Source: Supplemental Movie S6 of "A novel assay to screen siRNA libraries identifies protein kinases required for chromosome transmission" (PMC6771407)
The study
The authors built an imaging assay in human HT1080 fibrosarcoma cells carrying a non-essential human artificial chromosome that expresses short-lived GFP, and used it to screen siRNAs against protein kinases for effects on chromosome transmission. Selected kinases were then examined in HT1080 cells and in non-transformed retinal pigmented epithelial (RPE) cells.

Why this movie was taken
It belongs to a live-imaging set in which selected kinases were knocked down one at a time by siRNA to follow up observations in fixed cells. From the file name, the target here is PNCK. It is a single greyscale panel of 655 by 510 pixels with 408 frames. The signal is nuclear and probably a fluorescent chromatin label, but the available text does not name the marker. Brightness differs from cell to cell. The cell line is not stated for this movie (RPE or HT1080 are likely). Frame interval, total duration and scale are not given, and no clock or scale bar is printed. No control panel is shown in this file.

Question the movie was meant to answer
How do cells treated with PNCK siRNA go through mitosis, and what do the chromosomes and daughter nuclei look like during and after division?

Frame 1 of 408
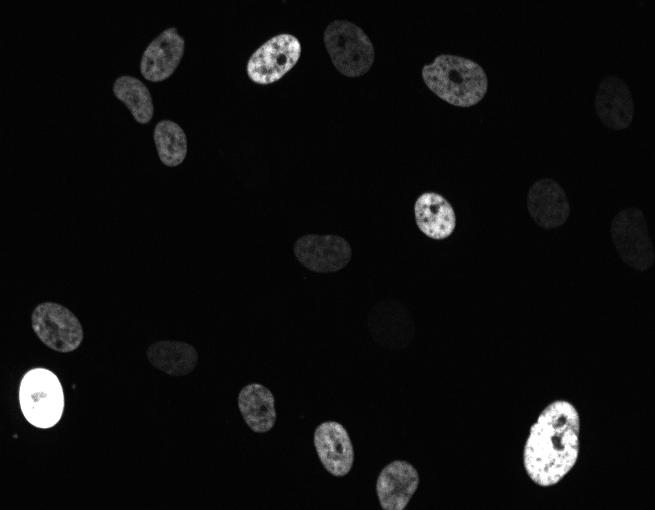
These human cells, probably RPE or HT1080, carry a nuclear signal that most likely marks chromatin, so we follow the genome while cytoplasm, spindle and membranes stay unseen. In a normal cycle the cell copies its DNA, condenses it into paired chromatids and dissolves the nuclear envelope. Spindle microtubules then attach to the kinetochores, and the checkpoint delays anaphase until attachment is complete. Sisters separate, and each set decondenses inside a new envelope. A lagging or bridged chromosome can end up in a micronucleus or a misshapen nucleus. The siRNA targets PNCK, a kinase of the calcium/calmodulin-dependent family, and the movie asks whether its loss disturbs any of these steps.

At present every visible cell is in interphase: the roughly nineteen nuclei, several of them very dim, are smooth-edged ovals with decondensed chromatin, and the better-labelled ones are finely mottled with dark holes where nucleoli exclude the label. None shows condensed chromosomes or a metaphase plate. Their very different brightness probably reflects uneven marker expression more than DNA content. One nucleus is notched, another has a small bump, and one bright nucleus is unusually large and uneven in outline, perhaps from earlier division errors or higher ploidy. One frame of treated cells cannot assign any of this to PNCK loss.

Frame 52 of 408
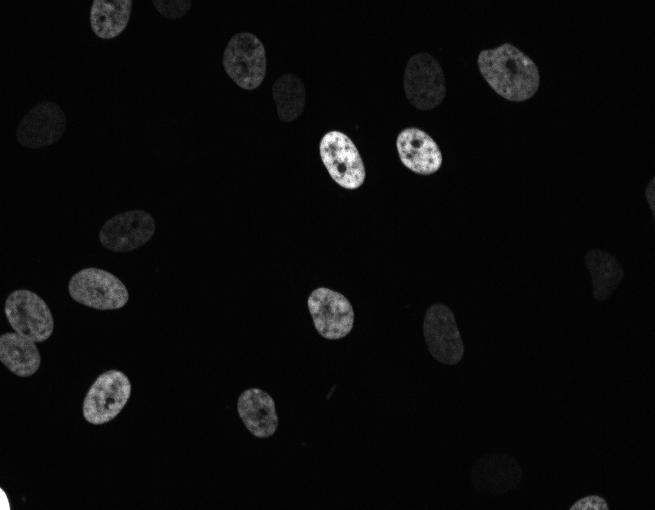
The first mitosis runs its whole course here, in a large, dim cell at the right edge, and it does so quickly. Its nucleus turns grainy at 11–12 as chromatin condenses, and by 13 the chromosomes form a prometaphase ring, so the envelope has probably broken down. They narrow into an edge-on plate by 17–20, and at 21 two sister sets stand apart. Release to separation thus takes about eight frames, so the kinetochores probably attach and satisfy the checkpoint without long delay under PNCK siRNA. No bridge or laggard is visible, though part of the cell lies out of view. By 26 both daughters are rounded nuclei at the edge. One nucleus there is strongly lobed at 33–44 and still concave at 52; it is probably one of them, its envelope re-formed or pulled unevenly.

The other cells stay in interphase and crawl in different directions, so this is individual motility and not stage drift. The cluster of three breaks up, and two of its cells travel several nuclear lengths together. They start equally small, but one nucleus enlarges about 1.6-fold by 52 while the other is unchanged at 24, so growth or flattening is uneven. Two bright cells draw together, one with a tiny faint speck beside its nucleus, perhaps a micronucleus or a label aggregate. The notched nucleus keeps a shallower indentation.

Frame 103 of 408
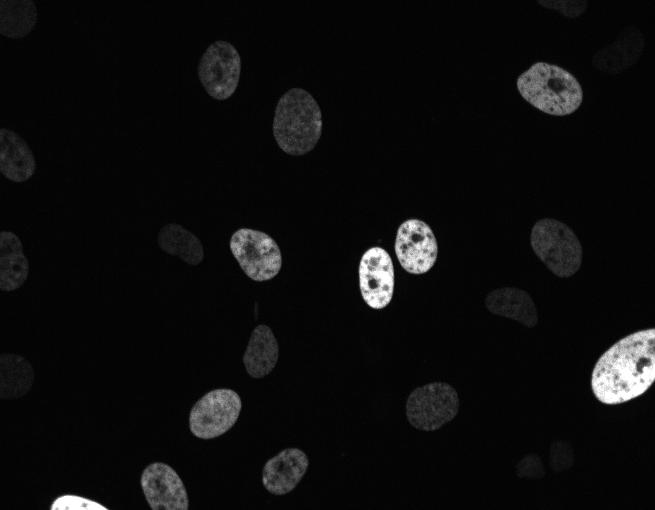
A second cell divides, dimly labelled and near the lower edge, and this time both daughters stay in view. Its nucleus is rounded at 84–87 and grainy at 88. By 89–90 the chromosomes form a ring around a clear centre, as in a prometaphase rosette, and by 92–93 they are a ragged plate. Two compact, parallel sister sets are apart at 95, as expected once the checkpoint is satisfied and cohesion is lost. They are rounded small nuclei by 98 and now two smoother, fainter nuclei that have drawn together side by side, so the sets have probably decondensed inside new envelopes. Chromosome release to separation takes about six frames, which argues against a prolonged checkpoint arrest in this cell. No bridge or lagging chromosome is visible, though so weak a label could hide a thin one.

The two bright interphase cells meet, slide past each other and begin to part, their nuclei remaining separate. The tiny faint body still travels beside one of them, which suits a small micronucleus or a label aggregate attached to that cell. The notch in the other nucleus deepens and then nearly smooths out, supporting reversible envelope deformation.

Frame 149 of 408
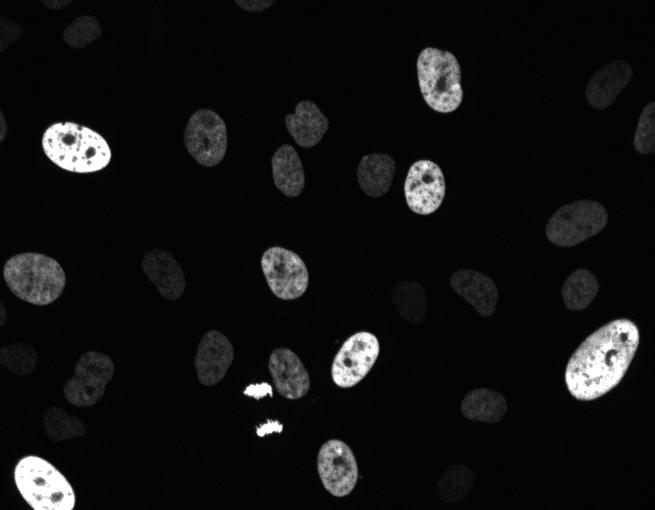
Mitosis is now proceeding briskly under PNCK siRNA: five cells divide in this interval, and none stalls with condensed chromosomes. One has a ragged, plate-like array at frame 111, with a few chromosomes or arms sticking out as if still aligning, yet its sister sets are apart by frame 118. Another shows a tangle of individual chromosomes at 118 and two nuclei by 126. The latest goes from coarse, condensing chromatin at 141 to two compact masses now, in late anaphase, its label concentrated by compaction. Such speed suggests that the kinetochores attach and satisfy the checkpoint without long delay.

The older daughters swell, dim and smooth as their chromatin probably decondenses, and crawl apart. One daughter of the tangled-chromosome cell remains cleft, while its sister is oval. Its envelope may have re-formed around unevenly gathered chromosomes, though such folds also occur in normal early G1. I see no bridge, lagging chromosome or new micronucleus, but brief or faint ones could be missed.

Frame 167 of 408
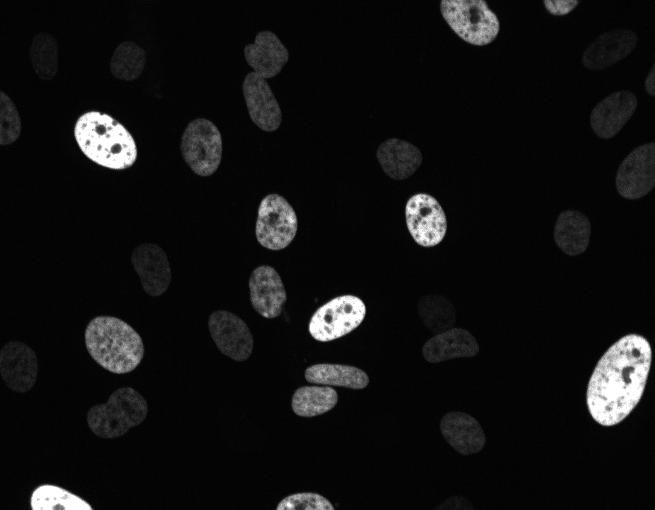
The newest daughters complete mitotic exit and enter early G1. Their anaphase chromatin is ragged at 149, forms compact, lobed masses by 152 and makes two smooth, dimmer nuclei by 155. As condensation relaxes and envelopes probably re-form and import protein, the same labelled chromatin fills a larger volume. Both nuclei are finely mottled without the large dark holes of their neighbours, so nucleoli are probably still rebuilding.

Having separated in anaphase, the sisters draw closer and lengthen across the division axis, one into a narrow rod, then slide past each other. This probably reflects spindle loss and respreading of the daughter cells after cytokinesis, although cell borders are unseen. I see no bridge, lagging mass or new micronucleus.

No other visible cell enters mitosis. The cleft older daughter keeps its notch while its sister moves up against it, and a dim bilobed nucleus near the left edge also keeps its shape. Such lasting lobes suggest envelope shape fixed at re-formation, but cannot be assigned to PNCK loss without a control.

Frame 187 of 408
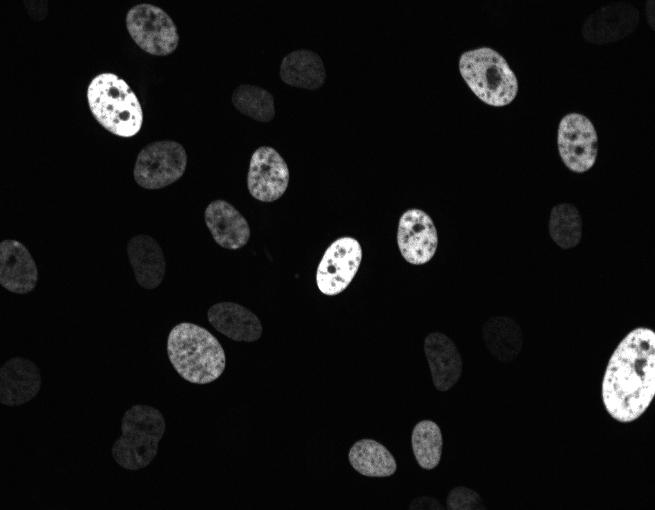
No visible cell enters or completes mitosis here; the cells crawl, and their nuclei deform and recover as they travel. The newest daughters travel together for a time, then move apart. The narrow rod shortens into an oval by 170, both nuclei lengthen again around 180, and they are plump once more by 187. This suggests changing tension as the young cells spread, with envelopes elastic enough to recover. Both stay finely mottled, consistent with early G1, and still show no bridge.

A dim nucleus stretches and becomes angular as it passes a very bright neighbour around 184, then becomes oval again, probably squeezed by its own migration or crowding. A central nucleus is likewise notched at 174 and nearly smooth by 187. In contrast, the dim bilobed nucleus rotates yet keeps its cleft, so its lobes are probably structural rather than imposed by a passing force.

In one upper cell, a large nucleolar void becomes prominent, perhaps through nucleolar fusion or because the nucleus tilted.

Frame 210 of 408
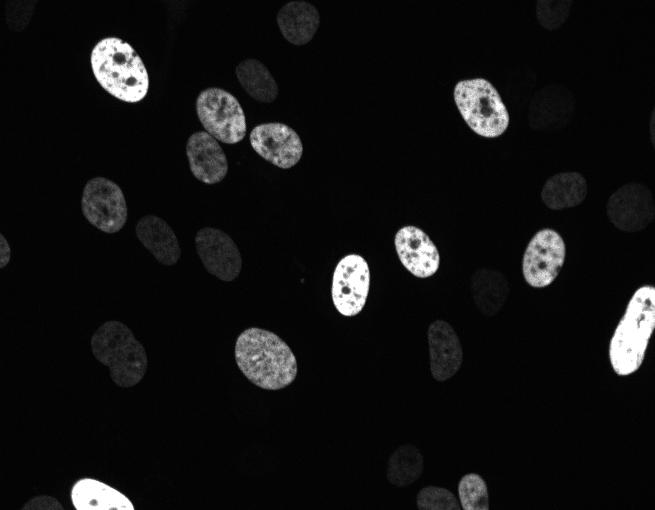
The cells remain in interphase and keep migrating, and no visible cell condenses its chromosomes or divides. The clearest change is in the large, very bright nucleus near the right edge, which narrows from a broad oval into a long, slightly waisted rod, mostly after frame 195; its visible width falls by about 30%. Part of it lies beyond the field between about 195 and 210, so the cut exaggerates the change, but the end that stays in view also tapers. Its chromatin stays decondensed with nucleolar holes, so this is probably the envelope yielding as the cell polarises or squeezes forward, though tilt could contribute.

A bright cell reaches a dim neighbour by 195, and their nuclei press together, slide past each other and separate by 206. Three other cells converge into a new cluster, yet each nucleus keeps its own boundary, so this is contact and not fusion. The bilobed nucleus turns again without losing its cleft, strengthening the case for a structural fold.

One of the newest daughters leaves the field around 195–199, and its sister is reaching the edge with no visible micronucleus, so their longer-term fate will be unavailable as evidence about PNCK.

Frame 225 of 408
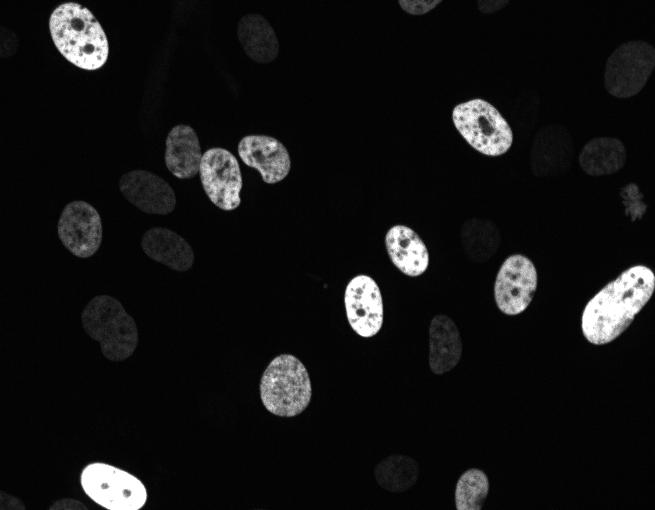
A dim cell near the right edge enters mitosis, the first entry since the division around frame 149. Its nucleus is smooth at 217 and only slightly coarser at 220. By 223 the chromatin has condensed into many separate grains still filling a round nuclear area, as in late prophase, and by 225 it is a small, ragged cluster with arms protruding. The envelope has probably broken down, letting spindle microtubules capture the chromosomes and draw them together. This looks like prometaphase, perhaps close to alignment. So rapid a start shows that condensation and gathering can proceed here under PNCK siRNA, but segregation is still to come.

In the upper cluster, one nucleus overlaps its dimmer neighbour from 213 to 220, then emerges on its other side, so these cells probably crawl over or under one another. The third nucleus becomes deeply notched and the passing one gains a smaller indentation, probably from local migration forces. The bilobed nucleus keeps its cleft.

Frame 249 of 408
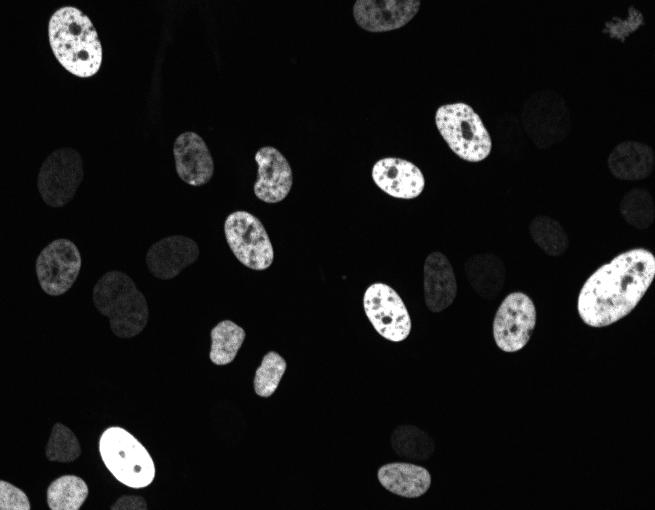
The population returns to mitosis, and two cells complete segregation without visible delay. The dim cell near the right edge goes from its ragged cluster at 225 to two parallel sister sets by 229 and small, separating nuclei by 233, so its chromosomes do segregate. In the lower centre, a nucleus already coarse at 225, probably in early prophase, holds dense chromatin grains at 229. It forms a ragged plate with projecting arms by 233 and is in anaphase by 237, so attachment probably satisfies the checkpoint quickly.

Its sister masses become lobed by 241, then enlarge and dim as chromatin decondenses. Both daughters stay indented, perhaps because their envelopes re-formed around uneven chromatin. I see no bridge, laggard or new micronucleus in either division. A dim cell probably also divides at the lower edge, largely out of view, and an upper-right cell reaches prometaphase by 249.

The rod-like bright nucleus broadens again, supporting reversible deformation, while the bilobed nucleus keeps its cleft.

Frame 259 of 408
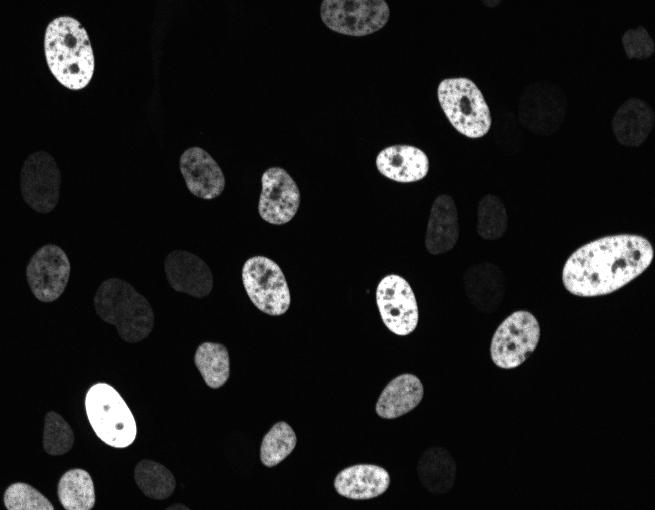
The upper-right cell leaves mitosis, so the prometaphase seen at 249 was not an arrest. Its chromosomes gather into a dense band by 250–251, and at 252 the sister sets are apart: one is a small, bent, compact mass and the tip of the other shows at the field's upper edge, on the far side of the former plate. That is about six frames after the chromosomes were released, so the checkpoint was probably satisfied promptly. By 254 the visible set is already rounding, and by 259 it has become a dimmer, more even, angular nucleus as its chromatin decondenses. Its sister lies almost entirely out of view, so this division cannot tell us whether the chromosomes were shared accurately.

The lower-centre daughters crawl apart as early G1 proceeds. One turns and fills out into a nearly smooth oval, while its sister stays angular, so the indentation noted earlier was at least partly temporary. Neither shows a bridge or micronucleus.

The large bright nucleus loses its notch and becomes a smooth ellipse, again suggesting elastic recovery. The bilobed nucleus keeps its cleft; two closely apposed nuclei in one cell could also explain it. No other visible cell enters mitosis.

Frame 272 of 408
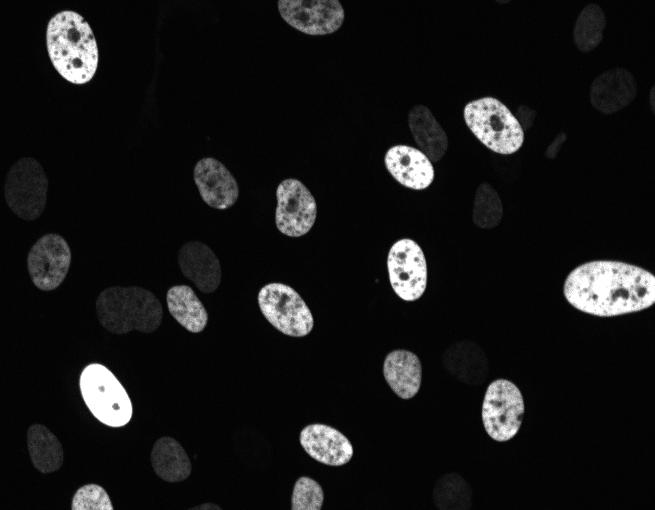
A very dim cell beside the bright upper-right nucleus passes through nearly all of mitosis. Its nucleus is smooth at 259 and grainy by 263 as chromatin condenses. It is a ragged cluster at 264–265, when the envelope has probably broken down, and its chromosomes form a narrow, uneven plate by 267–268. At 269 two curved sister sets have just parted, and by 272 they are far apart, one against the bright neighbour, as in late anaphase. Release to separation takes about five frames, so the checkpoint was probably satisfied promptly under PNCK siRNA. I see no laggard or bridge after 269, though this label is too weak to exclude one.

The angular upper-right daughter drifts out at the edge as another dim nucleus enters from above, near where the second sister set was last seen, so it could be that sister. An older interphase nucleus, tall and slightly concave, crawls up beside one of the right-hand division's daughters, presses against a bright cell from 266 and slides past it, while the daughter keeps its oval shape. The bilobed nucleus now looks waisted on both sides, which fits either a deep fold or two apposed nuclei.

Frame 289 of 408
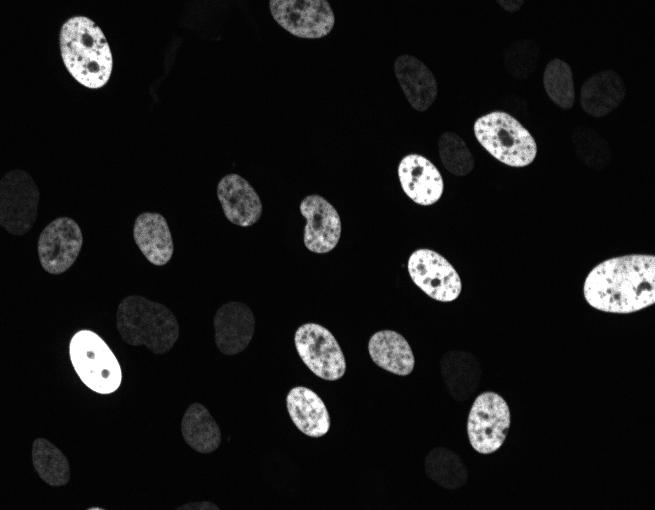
The very dim upper-right cell finishes mitosis, and its daughters enter early G1. The anaphase masses of 272, one still a narrow rod, are fainter, broader nuclei by 275–278 as chromatin decondenses and envelopes probably re-form. By 289 they are two similar, smooth ovals well apart on either side of older neighbours, so the cells have probably separated. No bridge or micronucleus is visible, though this weak label could hide one. No other visible cell enters mitosis.

Elsewhere the interphase cells crawl. One squeezes between the bilobed nucleus and a dim neighbour, its own nucleus slightly narrowed during contact and fuller after they part by 281. The central nucleus bends into a hook as its notch deepens from 278 onward, probably through local cytoskeletal force, with chromatin still decondensed. The bilobed nucleus turns again; its waist is now mainly a cleft on one side, which favours a folded single nucleus over two apposed ones without settling it.

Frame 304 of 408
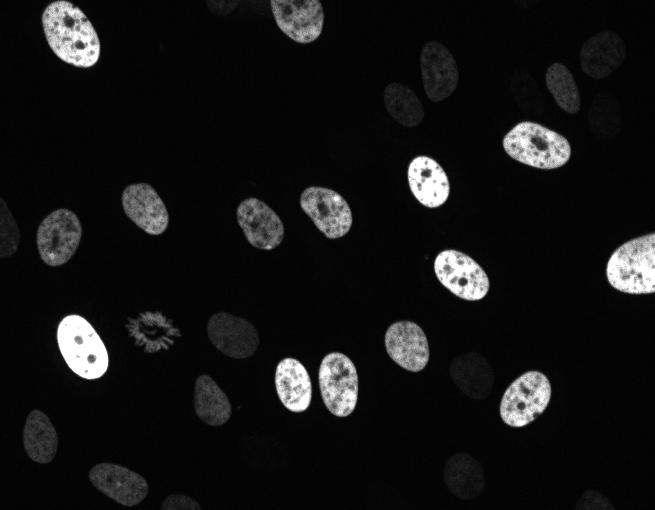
The long-lobed dim cell now enters mitosis, so its unusual nuclear shape did not stop it from cycling under PNCK siRNA. Its nucleus is only slightly grainy at 297–299. By 301–302 it is rounder and full of condensed chromatin threads, and by 303–304 these are individual chromosomes in a hollow ring, arms pointing outward. The envelope has therefore probably broken down and this is prometaphase. In other human cells such a rosette is typical of early prometaphase: kinetochores bind the sides of microtubules and dynein draws them rapidly toward the young spindle (PMC5832872), while the arms are probably pushed outward; here we are probably looking down the spindle axis. All visible chromosomes join one ring, which fits a single folded nucleus, although two nuclei in one cell could also pool theirs. Accurate segregation remains untested.

The hooked central nucleus gradually loses its notch and is nearly smooth by 304, again showing elastic recovery in interphase. The other visible cells crawl without entering mitosis.

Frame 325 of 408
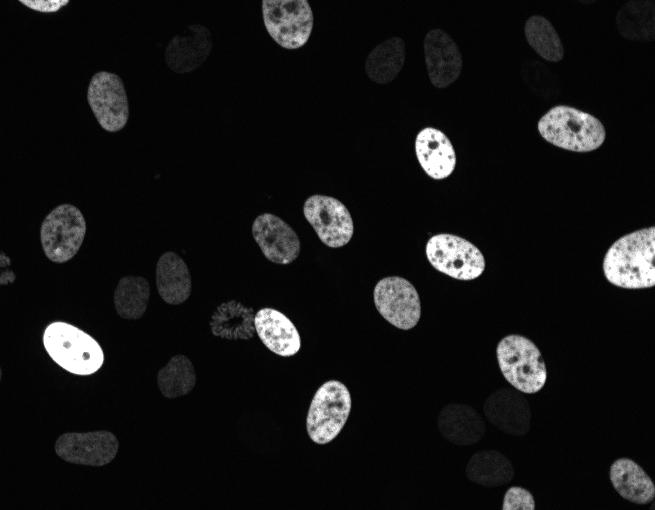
The long-lobed cell completes segregation, so its rosette was a stage on the way to anaphase and not an arrest. The ring at 304 is an edge-on plate with projecting arms by 307, probably because the spindle turned into the imaging plane. By 309 two compact sister sets lie apart on either side of that plate, about six frames after the ring first formed. One plate yielding two sets fits bipolar attachment and prompt checkpoint satisfaction, whichever nuclear shape came before.

The daughters are lobed at 315, then swell and dim as chromatin decondenses. By 325 one is almost oval and the other still indented, so the mother's deep cleft is not copied into both. No bridge, laggard or micronucleus is visible. An interphase neighbour crawls between them.

The next dim cell turns grainy around 321 and forms a prometaphase rosette beside a bright neighbour by 325. A cell at the left edge also divides: its nucleus condenses at 318–319, separate chromosomes appear at 320, and after passing almost out of view it shows two dense masses side by side at 325, probably sister sets just parting.

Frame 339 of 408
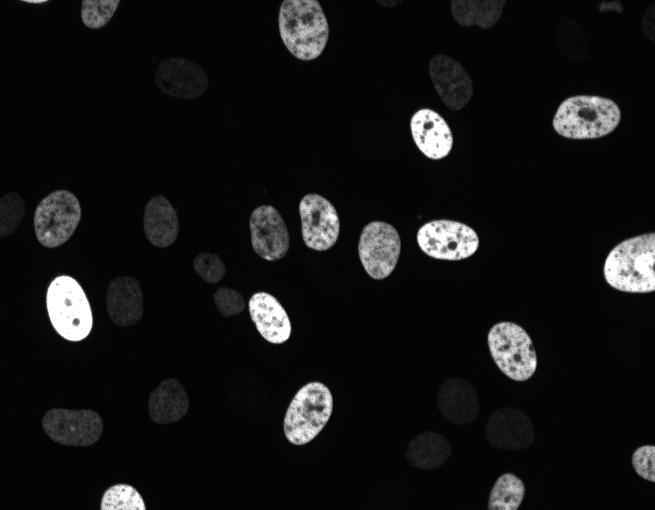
The dim cell that held the rosette at 325 finishes segregation and enters early G1. Its ring becomes a thick edge-on plate at 327 and a tighter one at 330, so its spindle probably turned while the chromosomes aligned. At 331 two compact, parallel sister sets are apart, and at 332 they lie well separated, implying prompt checkpoint satisfaction under PNCK siRNA, again without a visible laggard or bridge.

At 334 one set is a lobed ring with a small central gap, probably because its chromosomes had gathered around the pole-facing spindle. By 337 both are small, smoother, polygonal nuclei, and the sisters draw closer, probably as the spindle disassembles and the daughters respread. A small dark spot persists in the first, either the remnant of that gap or a rebuilding nucleolus.

At the left edge the two masses move apart by 326–327 and become two smooth dim nuclei by about 330, one beside an older neighbour, so that division is completed and both daughters form nuclei. The indented daughter of the long-lobed cell rounds out. At the upper edge ragged chromosome pieces at 335–337 give way to a short bar at 339, another mitosis whose stage and outcome lie out of view.

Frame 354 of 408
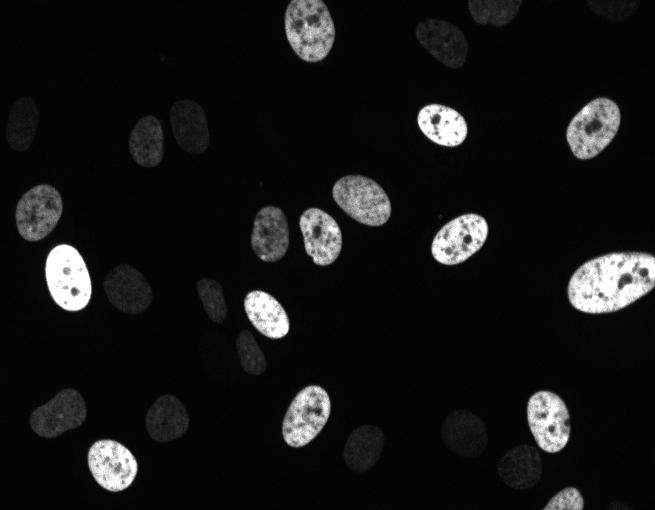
The newest daughters continue into early G1 as their cells respread, and one other cell is starting toward mitosis. The small polygonal nuclei of 339 change shape as they move. One daughter slides against its bright older neighbour around 344, emerges on the neighbour's far side by 347, and both sisters have lengthened into slim ovals by 354. Their similar size and lack of a visible bridge or micronucleus fit an even division, although image intensity alone cannot count chromosomes. The neighbour's nucleus is slightly indented while in contact and smooth afterwards, again showing a compliant envelope.

A dim, round nucleus touching a bright one near the lower right is becoming faintly coarser by 352–354, probably early prophase, with its outline intact.

The chromosome bar at the upper edge has left the field by 342, and the dim nuclei seen there later cannot be linked to it, so that mitosis has no known outcome.

A bright nucleus crawling downward keeps a round dark void at its rim, probably a nucleolus against the envelope or a small local invagination. A dim nucleus at lower left becomes waisted as it turns, perhaps through migration forces. Neither can be assigned to PNCK loss.

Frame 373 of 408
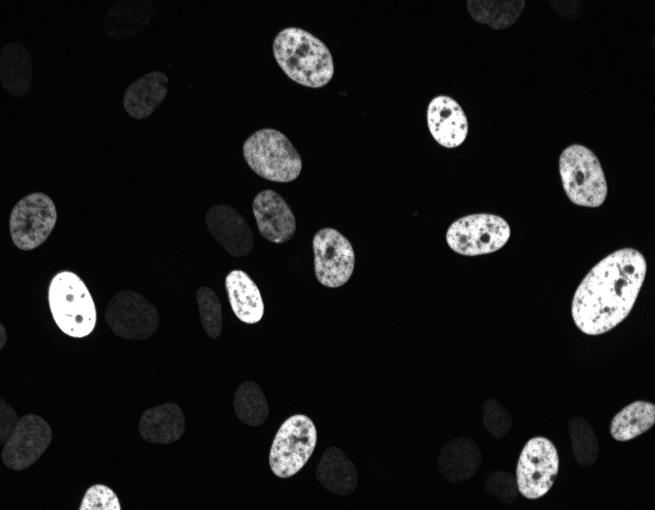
The dim cell beside the bright lower-right nucleus divides, again without a visible stall under PNCK siRNA. Its condensing nucleus is plainly grainy at 355. By 356–358 the chromosomes form a prometaphase rosette with arms pointing outward, and by 360–363 a tightening bar-like plate, suggesting that the spindle turned while they aligned. At 364 the bar opens into a rounded ring, probably the start of anaphase seen as the sets part, and at 365 one compact set is clear while only an edge of the other shows beside the bright neighbour that hides it. Release to separation takes about nine frames, the longest of the followed cells but still no arrest. By 369–370 the hidden sister emerges and two small nuclei lie on opposite sides of the former plate; by 373 they are smoother, as chromatin decondenses. No bridge or micronucleus is visible, though the neighbour covers part of the separation. A third dim nucleus nearby crawled in from the lower edge and is probably unrelated.

Of the previous sister pair, one fills out to an oval while the other stays slim beside its bright neighbour. The waisted lower-left nucleus rounds up, supporting reversible deformation.

